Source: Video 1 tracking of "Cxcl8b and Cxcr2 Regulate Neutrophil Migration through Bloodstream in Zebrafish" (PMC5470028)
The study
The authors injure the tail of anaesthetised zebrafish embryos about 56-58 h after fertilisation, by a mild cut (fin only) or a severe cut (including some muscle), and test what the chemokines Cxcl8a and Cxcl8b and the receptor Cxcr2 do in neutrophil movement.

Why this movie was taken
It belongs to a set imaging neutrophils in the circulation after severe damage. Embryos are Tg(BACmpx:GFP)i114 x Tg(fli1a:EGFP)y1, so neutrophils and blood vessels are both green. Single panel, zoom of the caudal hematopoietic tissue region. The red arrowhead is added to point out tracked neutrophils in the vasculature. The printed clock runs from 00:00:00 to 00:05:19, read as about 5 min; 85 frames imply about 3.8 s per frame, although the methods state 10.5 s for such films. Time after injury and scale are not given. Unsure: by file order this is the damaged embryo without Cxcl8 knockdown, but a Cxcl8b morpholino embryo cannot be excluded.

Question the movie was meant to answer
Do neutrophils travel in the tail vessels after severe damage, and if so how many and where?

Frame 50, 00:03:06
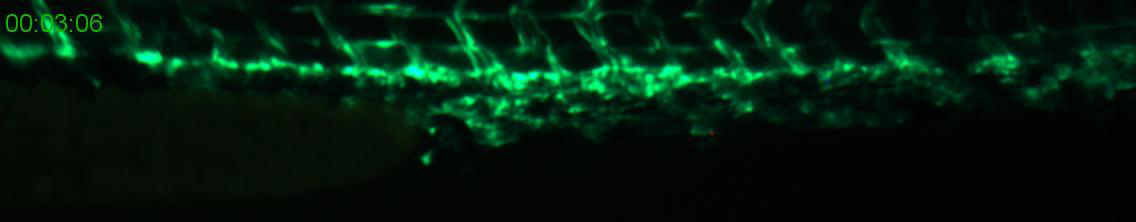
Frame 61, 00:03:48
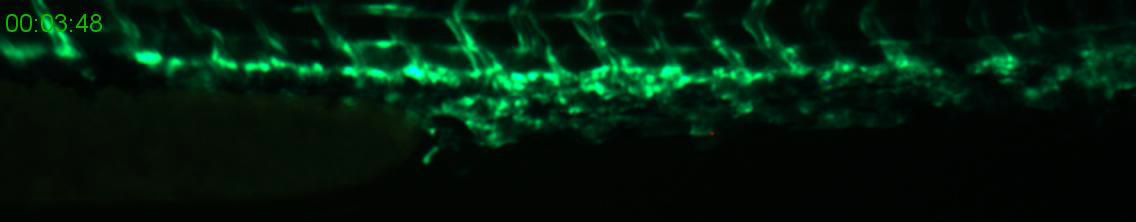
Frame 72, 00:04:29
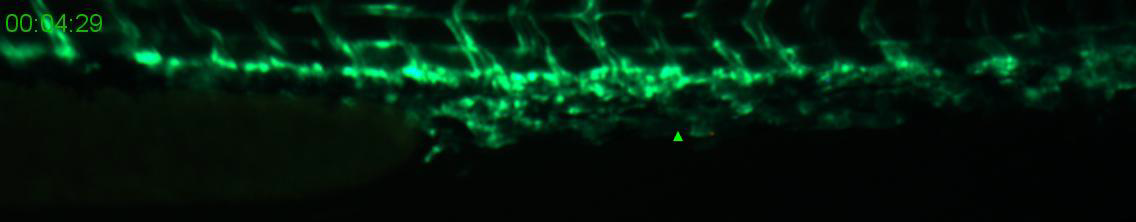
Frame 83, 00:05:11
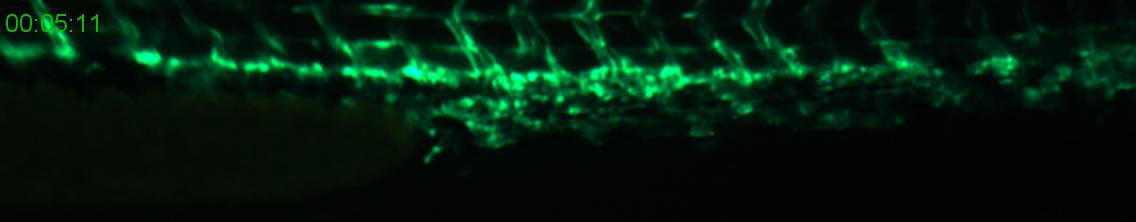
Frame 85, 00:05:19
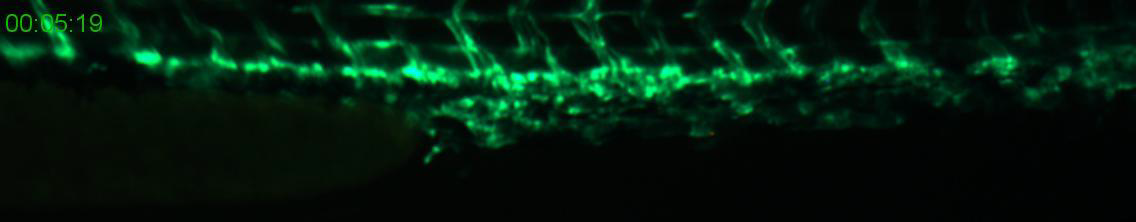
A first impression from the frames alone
A niche body lengthens into the plexus, then is lost as a bright body moves headward beside it. The notes record a body hanging further into the plexus while attached, its loss at about 277 s, a streak just headward of it, then a body further headward at 281 and 285 s. Stretching, detachment and movement with the venous stream would be a direct view of a neutrophil entering the blood from the niche. That the moving body is the same cell is inferred. The shared GFP and the jump near frame 68 allow endothelial remodelling or a passing cell instead.

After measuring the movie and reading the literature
A bright body detaches and drifts downstream
In one wounded zebrafish tail, a small fluorescent body hanging below the main artery lets go between two frames and a body of roughly similar total brightness appears just downstream, which looks like one cell coming loose into the blood-forming plexus, although its identity and its entry into the blood were not tested.

After a severe tail cut, neutrophils from the caudal blood-forming tissue appear in the circulation. The source paper counts them in flow; the first reader thought this movie caught one leaving. What cannot be tested comes first: both neutrophils and vessels are green, there is one view, and I opened no uninjured control. Cell identity, entry into a vessel and cause are therefore untested.

What is seen is one event in one embryo. In the arrow-free copy, a small body hangs under the aortic wall at (771,80). Its site brightens through the movie and its tip descends only 0.6-0.7 pixels within each unbroken segment. Between frames 73 and 74 it vanishes. In that frame a streak appears immediately headward, then a compact body at (731,82) and (726,79). Those three frames hold the three largest gains in this corridor among 70 tested, and nothing comparable stands tailward just before. Lost and gained brightness agree only roughly: threshold-free ratios are 0.74, 1.05 and 0.86, and thresholded ratios run from 0.58 to 1.99. One cell coming loose is the best reading, about 80 %. The cell the authors marked runs along a separate ventral path.

Evidence against deserves equal space. A fainter body travelled the same corridor at frames 61-66 while the attached body stayed. In f5, one loss has a matching headward streak (-1662, +1510), but another does not, and f5 probably shows the same embryo. Candidates inspected in f7 (three) and neutrophil-only f10 (seven) gave no clear release.

Identity stays open: a neutrophil leaving its niche (about 40 %), a blood progenitor leaving the aortic floor, or a cell already in the lumen that had lodged.

A warning for users of this movie: frames 77-85 repeat 68-76 exactly under a running clock, and there are five earlier splices. The detachment plays twice, and times across splices are unreliable. The event itself lies inside an unbroken stretch. The text I read does not mention this; I draw no conclusion about its cause.

The source figures that show this experiment plot circulating counts (Figs 2, 4) and draw entry as a model (Fig. 6); none shows this event. Neutrophils crossing from this tissue into the vein, rounding up and rolling away were reported by PMC7604347. This is at most one further example. Separate colours for neutrophils and vessels, with depth, would settle it.

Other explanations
(a) Same cell, but a fli1a+ blood progenitor released from the aortic floor or leaving the niche: about 20 %. For: hangs from the ventral aortic wall; EHT is imaged at 48-72 hpf, with a narrow foot before release (PMC6105311). Against: there the cell exits to the subaortic space and moves by amoeboid migration.
(b) Same cell, already inside the vessel, lodged and re-released: about 20 %. For: another body stalls and crawls in the same channel at f61-67. Against: this one is present and brightening for a long time.
(c) Coincidence of a passer with retraction or focus loss: about 15 %. For: corridor used at f61-66; imperfect brightness match. Against: the largest gains of 70 frames fall exactly at the loss.
(d) Endothelial remodelling, focus, drift or codec: about 5 %. Neighbouring walls steady at f74; 73|74 is not a splice.
(e) Cell marked by the green arrow: excluded; separate ventral path, (845,120), (690,126), (525,130) at f71-73.

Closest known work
PMC7604347 (opened): nearest. After larval heart or tail injury, neutrophils migrate across endothelium from the CHT into the cardinal vein, become spherical and roll or flow off (their Suppl. Video 6, not viewed). Same: tissue, injury, release then rolling. Differs: cell type labelled separately. Left as new here: only a loss/gain timing and brightness check on one cell of unknown type.
PMC10427629 (opened): CHT-derived neutrophils use vessels in the 2nd-3rd hour after damage.
PMC6105311 (opened): EHT release from the aortic floor, average 5.5 h from cup stage; basis of rival (a).
PMC5470028 (source, opened).

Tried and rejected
Ventral plexus edge (704,134) and (742,107): unchanged at f74. Green-arrow cell as the mover: separate path. Splice/codec origin: steps at 67|68 and 76|77, not 73|74. Tight brightness conservation (5-12 %): rejected after changing threshold and baseline. f5 as the same recording as f3: no frame matched, correlation flat near 0.85; same embryo remains likely. Repeat in f10: none clear among 7 hits. No scale was given, so no speeds in micrometres.

